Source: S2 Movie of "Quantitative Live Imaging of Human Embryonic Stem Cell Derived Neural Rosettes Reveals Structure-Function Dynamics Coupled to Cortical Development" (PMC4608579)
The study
The authors differentiate human embryonic stem cells into cortical neural stem cells, which in culture can form neural rosettes, multicellular structures arranged around a lumen. They film living cultures and measure the direction and speed of cell motion.

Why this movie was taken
It is the non-rosette comparison for movies of rosettes. The cells are the H9-derived HES5::eGFP reporter line, untreated. Green is cytoplasmic GFP, which reports Notch activation and marks neural stem cells. The same field is shown twice, one series after the other: first GFP fluorescence, then matched phase contrast (grey), so time restarts when the image turns grey. Widefield imaging, one image every 5 min for 250 min. Scale bar 50 µm. The non-rosette area analysed was adjacent to a rosette and is not outlined here, so the field may include a rosette; the culture day is not stated for this movie.

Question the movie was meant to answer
How do cells outside rosettes move over about four hours, and does their motion have any preferred direction?

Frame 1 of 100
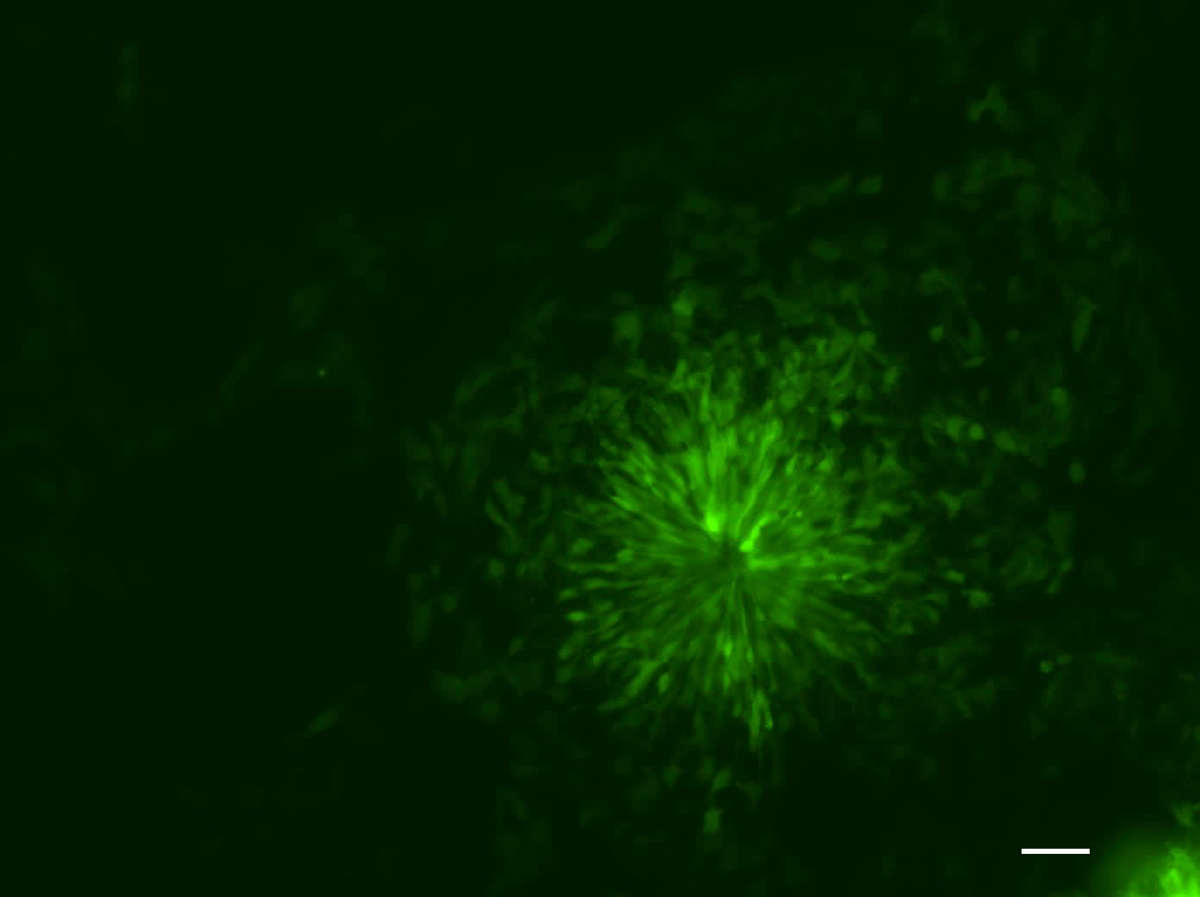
Human neural stem cells in this culture have organised themselves into a rosette, a dish counterpart of the neural tube's epithelium. HES5-GFP shows slender cells roughly 250 µm across in total, all pointing at one small dim centre, which is probably the lumen. In other work on rosettes and the embryonic neuroepithelium, apical ends meet at the lumen, held by N-cadherin junctions, while nuclei shuttle along each cell's long axis with the cell cycle and divide at the apical side. Notch signals from neighbours switch on HES5, which holds back neuronal differentiation.

Outside the rosette that order falls away: the surrounding reporter-positive cells are dimmer, scattered, irregular or short-branched, and point in mixed directions. Lower GFP there suggests weaker Notch activity, although tightly packed, thicker tissue also looks brighter in widefield. The dark expanses need not be empty, since cells without HES5 activity would be invisible here. A second bright cluster at the field's edge may be another rosette.

The experiment asks whether cells lacking a shared apical centre still move with a preferred direction. In the rosette, geometry offers a radial track; outside, I would guess motion is less aligned. One frame shows only shape and reporter level, not movement.

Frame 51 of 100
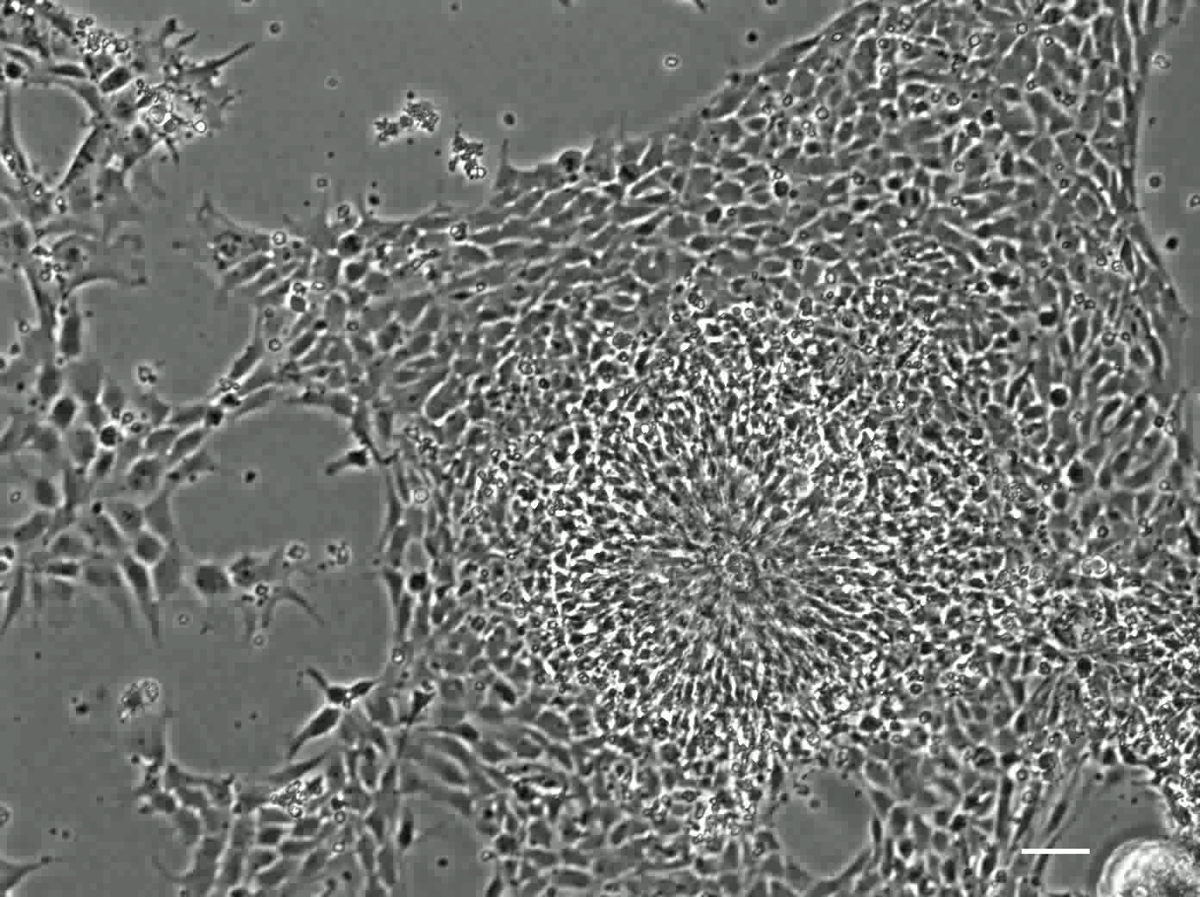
Over the four hours of GFP imaging the rosette held its architecture while cell bodies travelled along its radii. The centre and radial array stayed in place, but a very bright body beside the lumen slid outward, from about 20 to 50 µm from the centre in some 110 min, roughly 15 µm per hour. Near 130 min a rounded body sat at the lumen's edge for about 20 min, possibly an apical division. This fits interkinetic nuclear migration, in which, in other neuroepithelia, nuclei move away from the lumen in G1 and return to divide there (PMC10609122), though cytoplasmic GFP shows the cell body, not the nucleus. Outside, reporter-positive cells changed shape and position without building a comparable radial order, and a few compact, rounded bright cells appeared, either entering mitosis or detaching.

Phase contrast now returns to the start of the same period and corrects the "scattered" picture: the dim cells belong to a nearly continuous sheet, much of it with little HES5-GFP. A small ring at the rosette's centre supports a lumen. Cells along the sheet's free edges stretch parallel to them, so edges may guide motion locally. The corner cluster is a refractile, rounded mass, more likely a thick aggregate than a flat rosette.

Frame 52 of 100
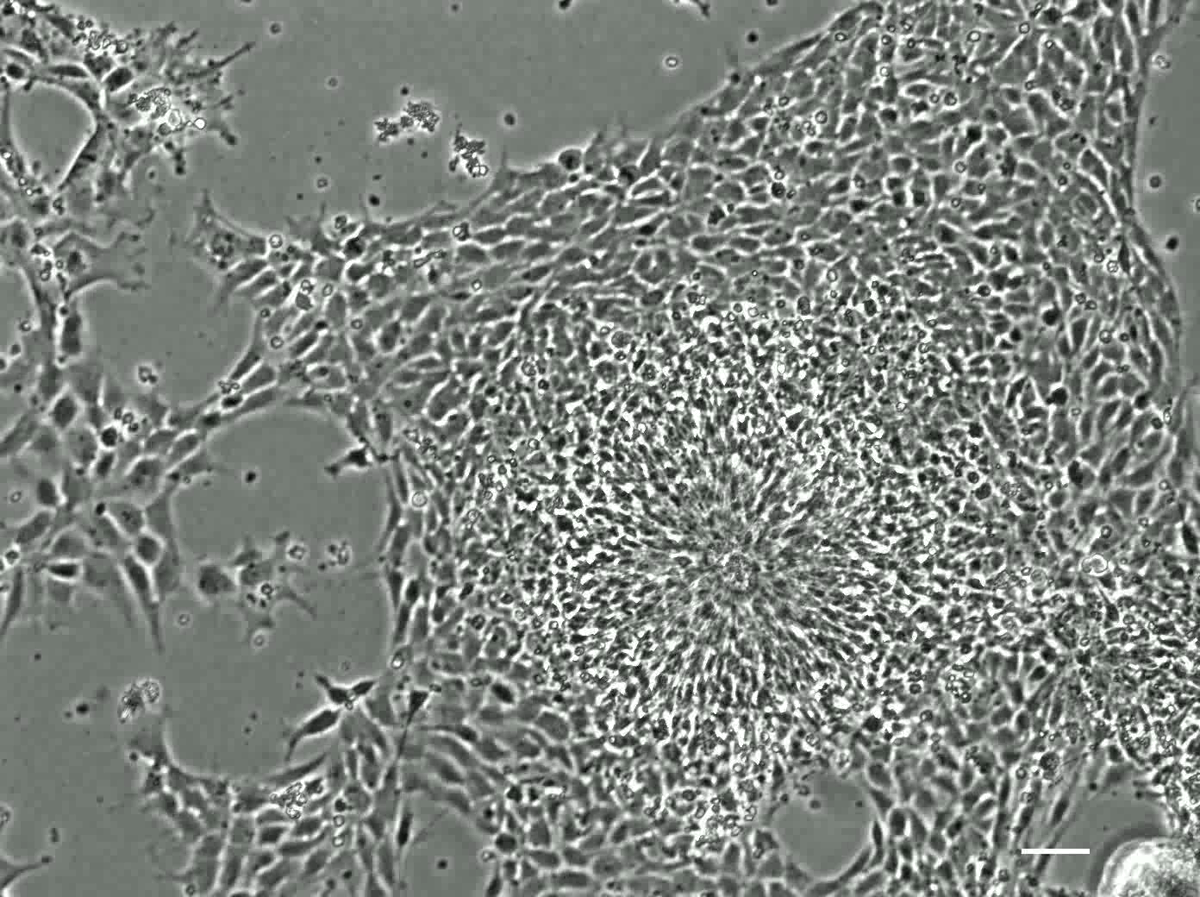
Over these five minutes the tissue barely rearranges. The rosette's centre and radial array stay in place, and so do nearly all recognisable cell bodies in the surrounding sheet. Cells crawling at a few to some tens of µm per hour, a typical range in culture, would move only about 1–3 µm in this time, so one interval cannot show whether the non-rosette cells prefer a direction.

The faster activity is at free margins. The small isolated group in the cell-free gap reshapes its thin processes while its bodies hardly shift, and a spike on the sheet's upper edge is withdrawn or flattened. This is probably actin-driven protrusion and retraction testing the substrate, which need not lead to net travel. Inside the sheet, neighbours leave little room for such protrusions.

The central ring looks less distinct, but the image also became sharper overall, so I would not read this as lumen closure.

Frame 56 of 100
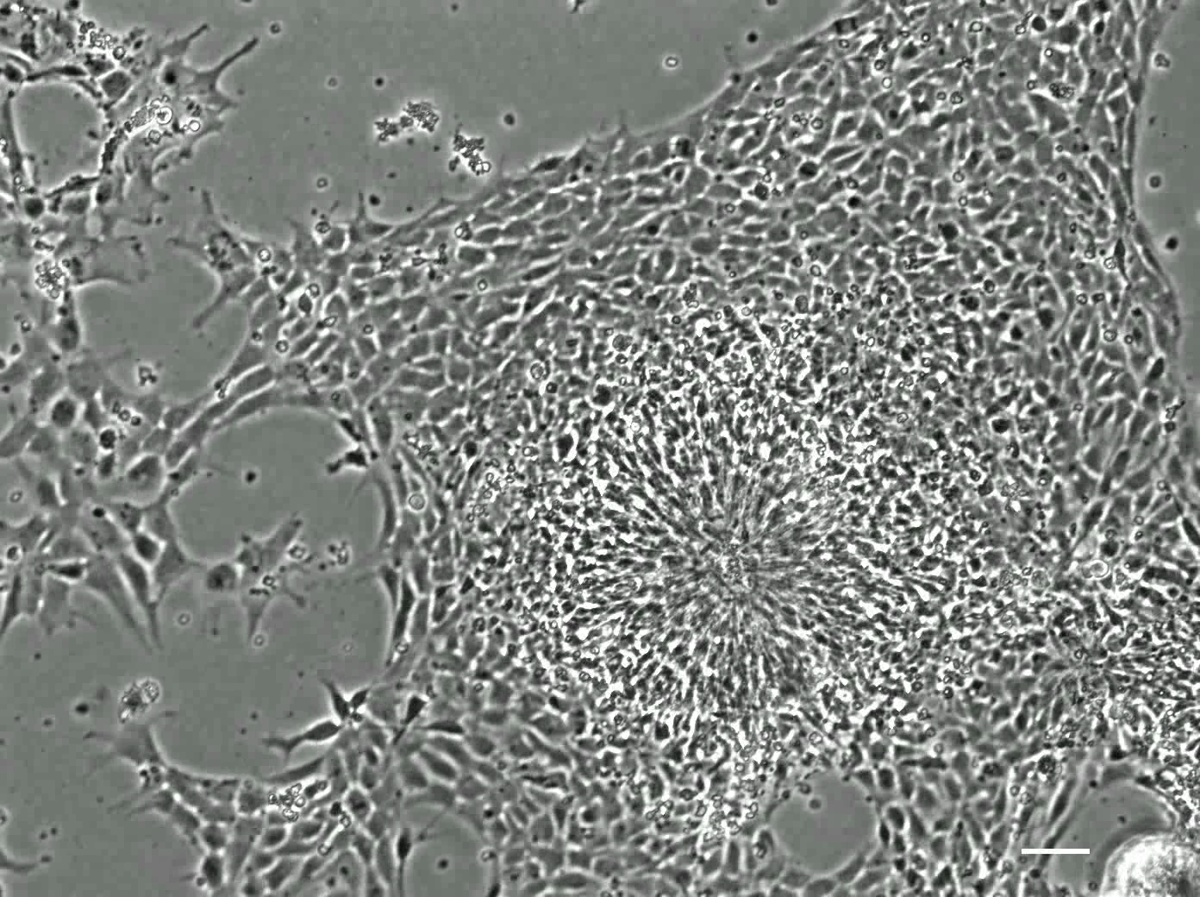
The cells bordering free space are probing it and dividing, while the sheet as a whole stays in place. A compact cell on the upper edge shows a dark band across its middle, as chromosomes lined up at metaphase would, and within 10 min splits into two bodies that begin to flatten into the border, so proliferation continues outside the rosette.

Over about 20 min several margin cells also push out pointed processes: new spikes rise from the upper edge, the cell group at the sheet's tip sends a long process into the gap, and the edge cells below fan outward. Yet the margins barely advance and the cell-free gaps keep their outlines, so protrusion is not yet becoming collective spreading. The isolated group lengthens its arms, and a neighbouring sheet cell now seems to reach its rounded member.

These protrusions face open substrate, a local bias and not a shared direction. Inside the sheet, cell outlines change but I cannot see common drift.

The main rosette remains centred. The dense tissue beside it also has cells converging on a smaller focus, present at the start of this interval, probably a second rosette; not everything outside the main one is unpatterned.

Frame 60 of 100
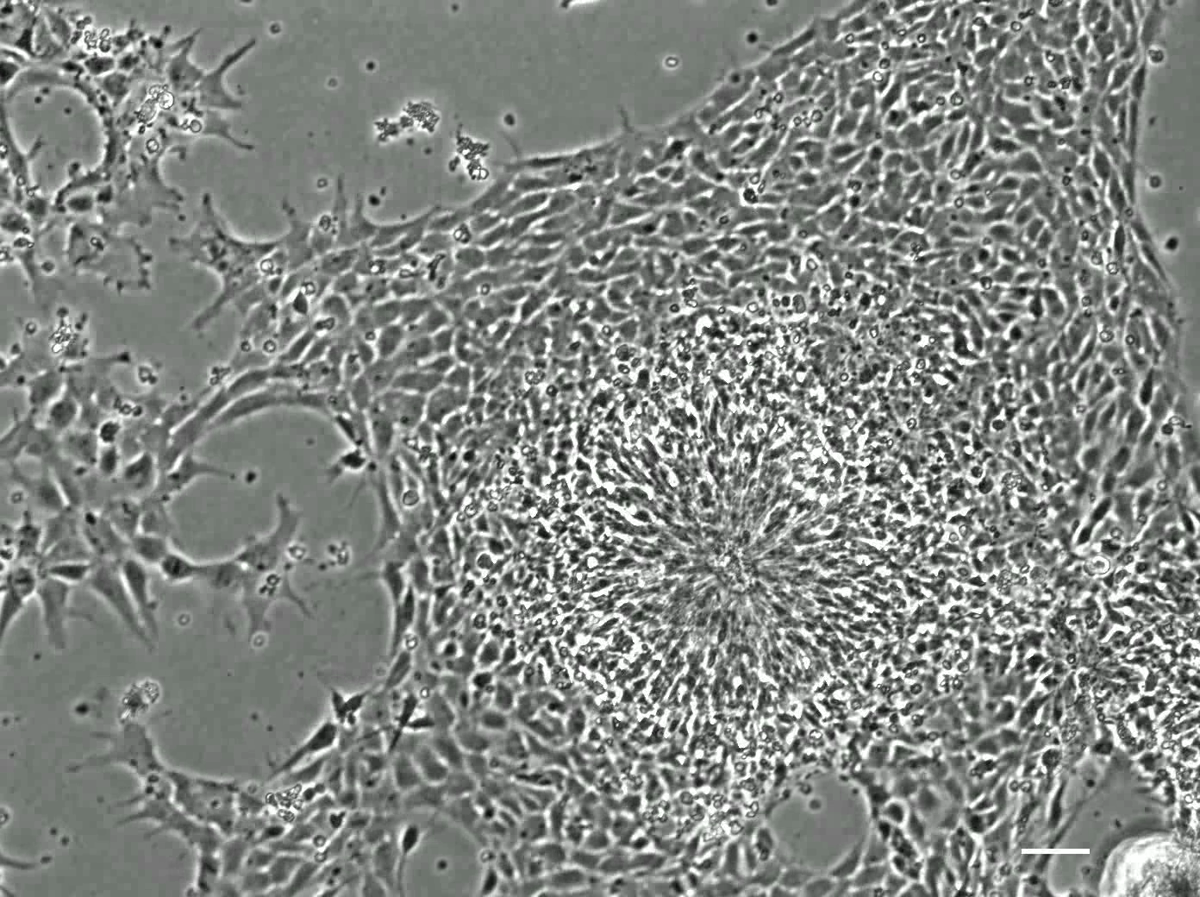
The isolated cell group is being tied into the sheet by two cells. Its rounded member has flattened and stretched toward the sheet, meeting a sheet cell that has drawn itself into a compact, dark body with banding across its middle, probably entering mitosis while keeping the contact. A smooth concave edge spans both. Such an arc suggests tension, although the group itself has hardly been pulled across the gap.

Division goes on elsewhere outside the rosette: below the large gap a rounded cell holds a dark metaphase-like plate and then becomes two, and a rounded cell near the upper edge splits at about the same time.

Other margin cells keep remodelling. One on the upper edge extends a long process along the border, while the spindle cell at the lower gap withdraws its outer arm and takes a new angle. Protrusions therefore run along the edge as well as into open space, and the margins still barely advance, which weakens any simple outward bias.

The rosette's centre and radial array persist although the pattern of cell bodies changes. On its outer flank, a few cells seem to converge on a small, smoother patch, possibly another apical focus but not yet convincing. The sheet interior shows no obvious common drift.

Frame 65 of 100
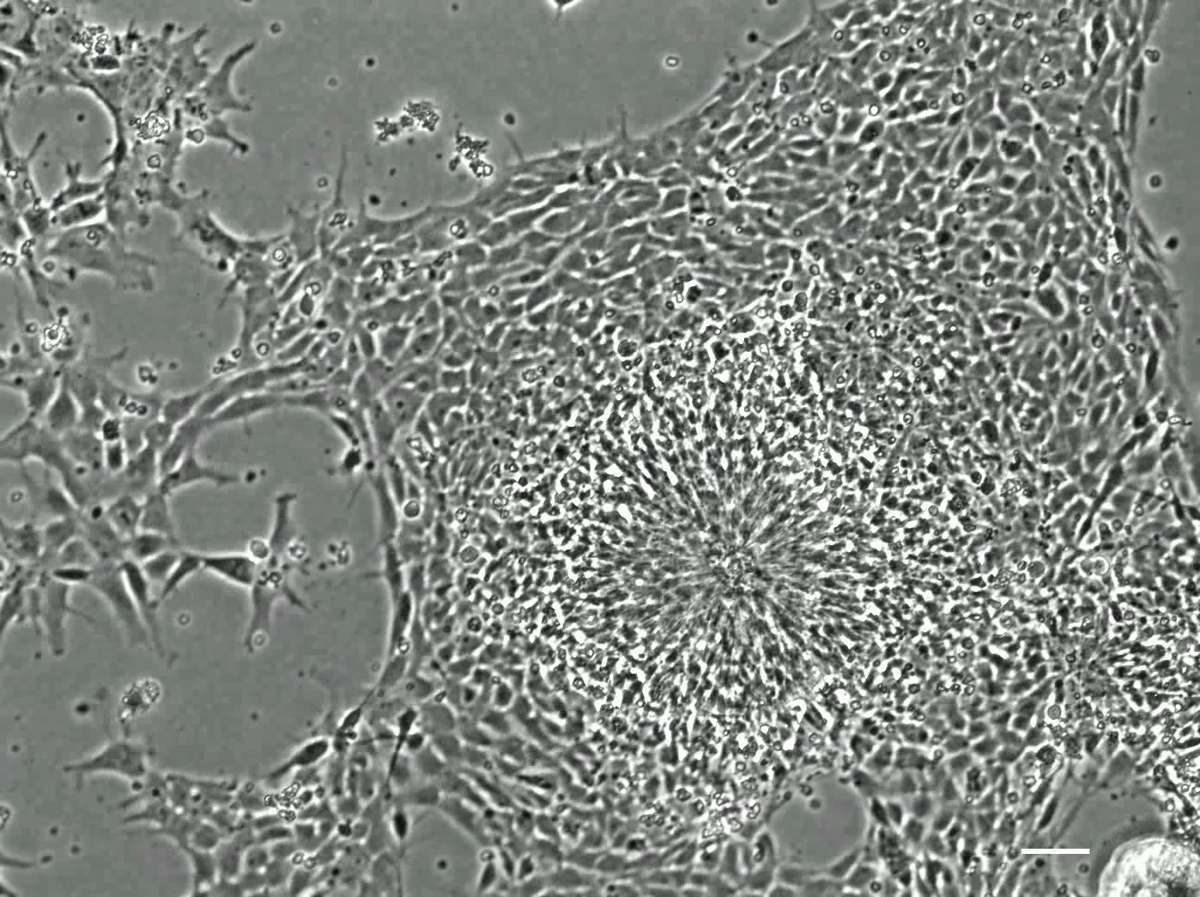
The sheet cell anchoring the bridge divides without breaking it. Its dark band separates into two within 5 min, a cleavage follows, and by the end of the interval two spindle-shaped daughters lie side by side, one of them still holding the strand. The group's former rounded member condenses meanwhile into a dark wedge joined to that daughter at a narrow point, so the broad concave bridge becomes a lean, taut-looking line. In the group itself another cell contracts into a blebbing, refractile ball that stays attached, probably a dying cell. The group keeps its long arms and still hardly moves.

In the upper sheet another cell forms a metaphase-like plate and splits within about 10 min.

A similar link may be forming at the sheet's tip: the cell group there withdraws its downward arm and reaches toward the neighbouring island, apparently touching it. Along the large gap's rosette-facing margin, cells straighten into a smoother edge, and a previously branched cell becomes a spindle continuing that line. Cells outside the rosette thus seem to orient by local contacts and borders, while a long spike on the upper edge shows that free-space probing continues.

The rosette keeps its centre. The small smooth patch on its flank persists with fine processes around it, slightly strengthening the case for another focus, still without a clear lumen.

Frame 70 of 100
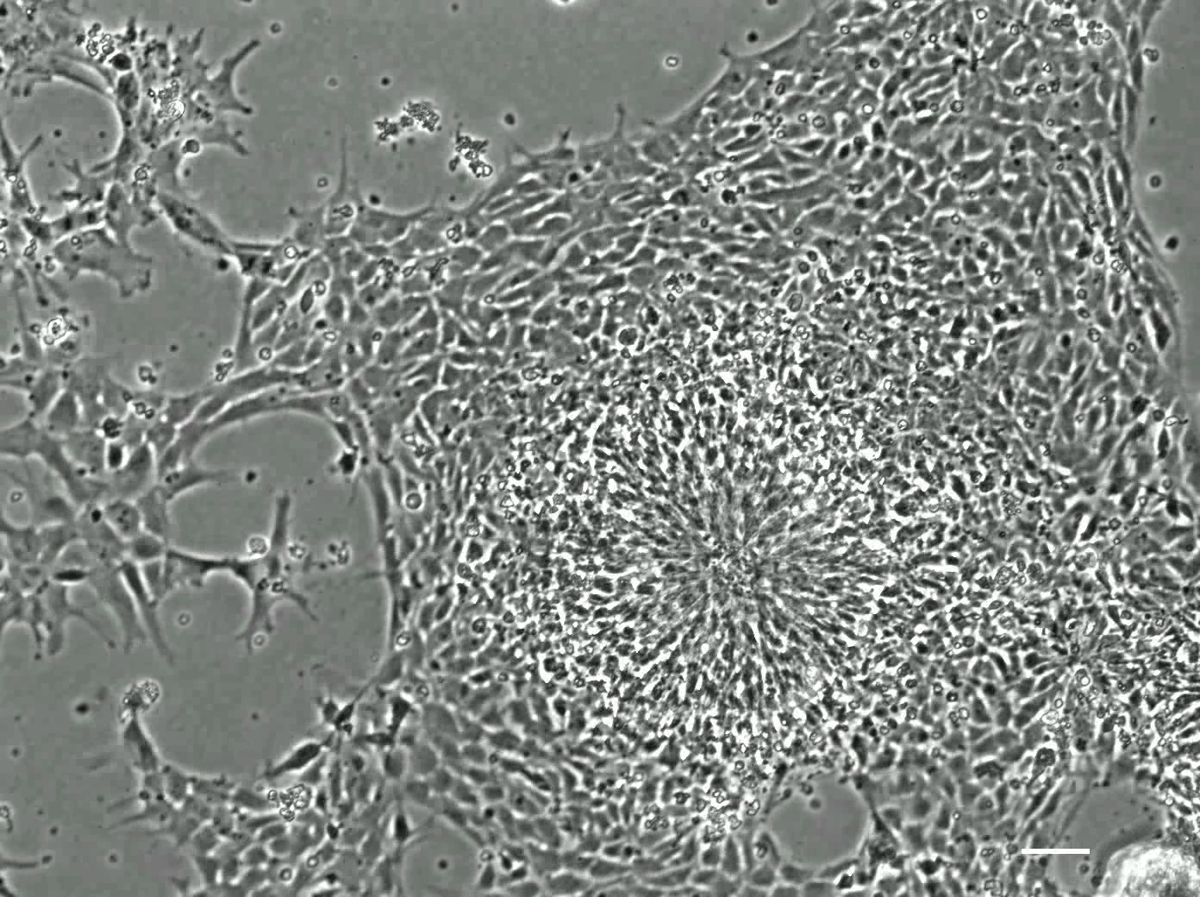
The cell bridging to the isolated group enters mitosis and divides in place. A dark plate forms across the widest part of its wedge-shaped body, then becomes two dark masses that move apart along the strand within about 5 min, and by the end a thin, dark waist joins two halves. The strand thins because this cell is cleaving, and not only because it is under tension. The division axis follows the bridge, as in other cells, where stretched shape and anchorage guide the spindle. The group still stays put.

In the upper sheet another cell splits in the same interval, so divisions are not confined to the border.

The contact at the sheet's tip has become a lasting bridge: a spindle-shaped cell spans to the neighbouring island, and the margin below it is now nearly straight, as expected for cells under tension. One cell on the large gap's lower margin gives up its outward arm and stretches in a new direction, reaching a refractile clump. New short spikes appear along the upper edge without clearly advancing it. These reorientations follow local attachments, not one shared axis.

On the main rosette's flank, fine processes now radiate around the smooth patch, making a small apical focus more plausible, though sharper focus may contribute. The neighbouring smaller rosette also looks clearer. The main rosette's centre stays fixed.

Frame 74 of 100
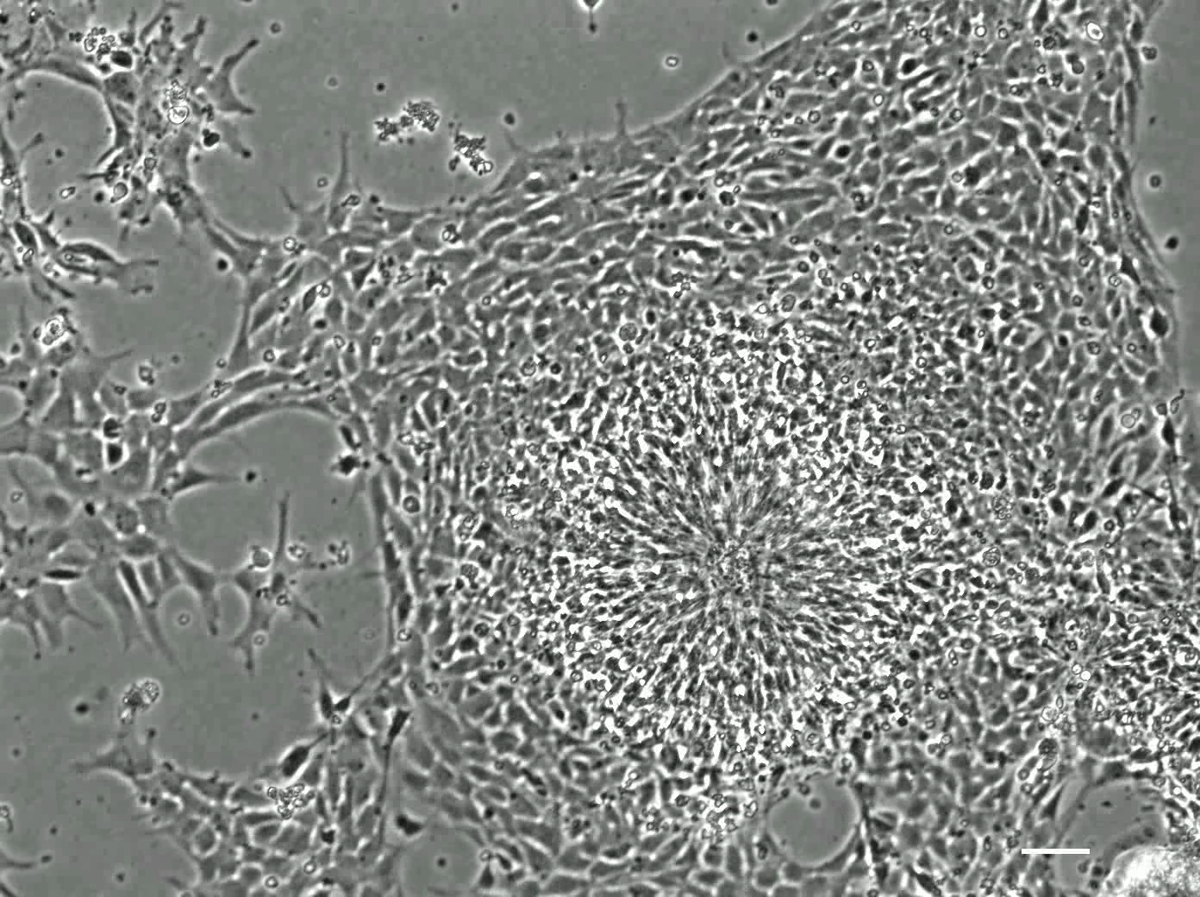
The two halves of the bridging cell re-spread as daughters, and this is how the strand between group and sheet is lost. The daughter on the sheet side flattens into a broad cell and puts out a new downward process; its sister stays as a small dark wedge on the isolated group. Between them only a narrow, pale seam is left, and a thin intercellular bridge may persist there. The strand therefore parts mainly by cytokinesis and re-spreading, and need not have been torn by contraction. The group keeps its long arms and nearly its old position.

The lower-margin cell lets go of the refractile clump, which stays behind, and stretches outward again, so that foothold was temporary. In the neighbouring island, a broad, flat cell narrows into spindle-shaped processes. The bridge at the sheet's tip still holds.

Border cells thus exchange attachments within tens of minutes, with repeated reversals and little net advance. The main rosette keeps its centre. The smooth patch on its flank and the smaller rosette are both less distinct, perhaps from a focus change, so the extra focus remains unconfirmed.

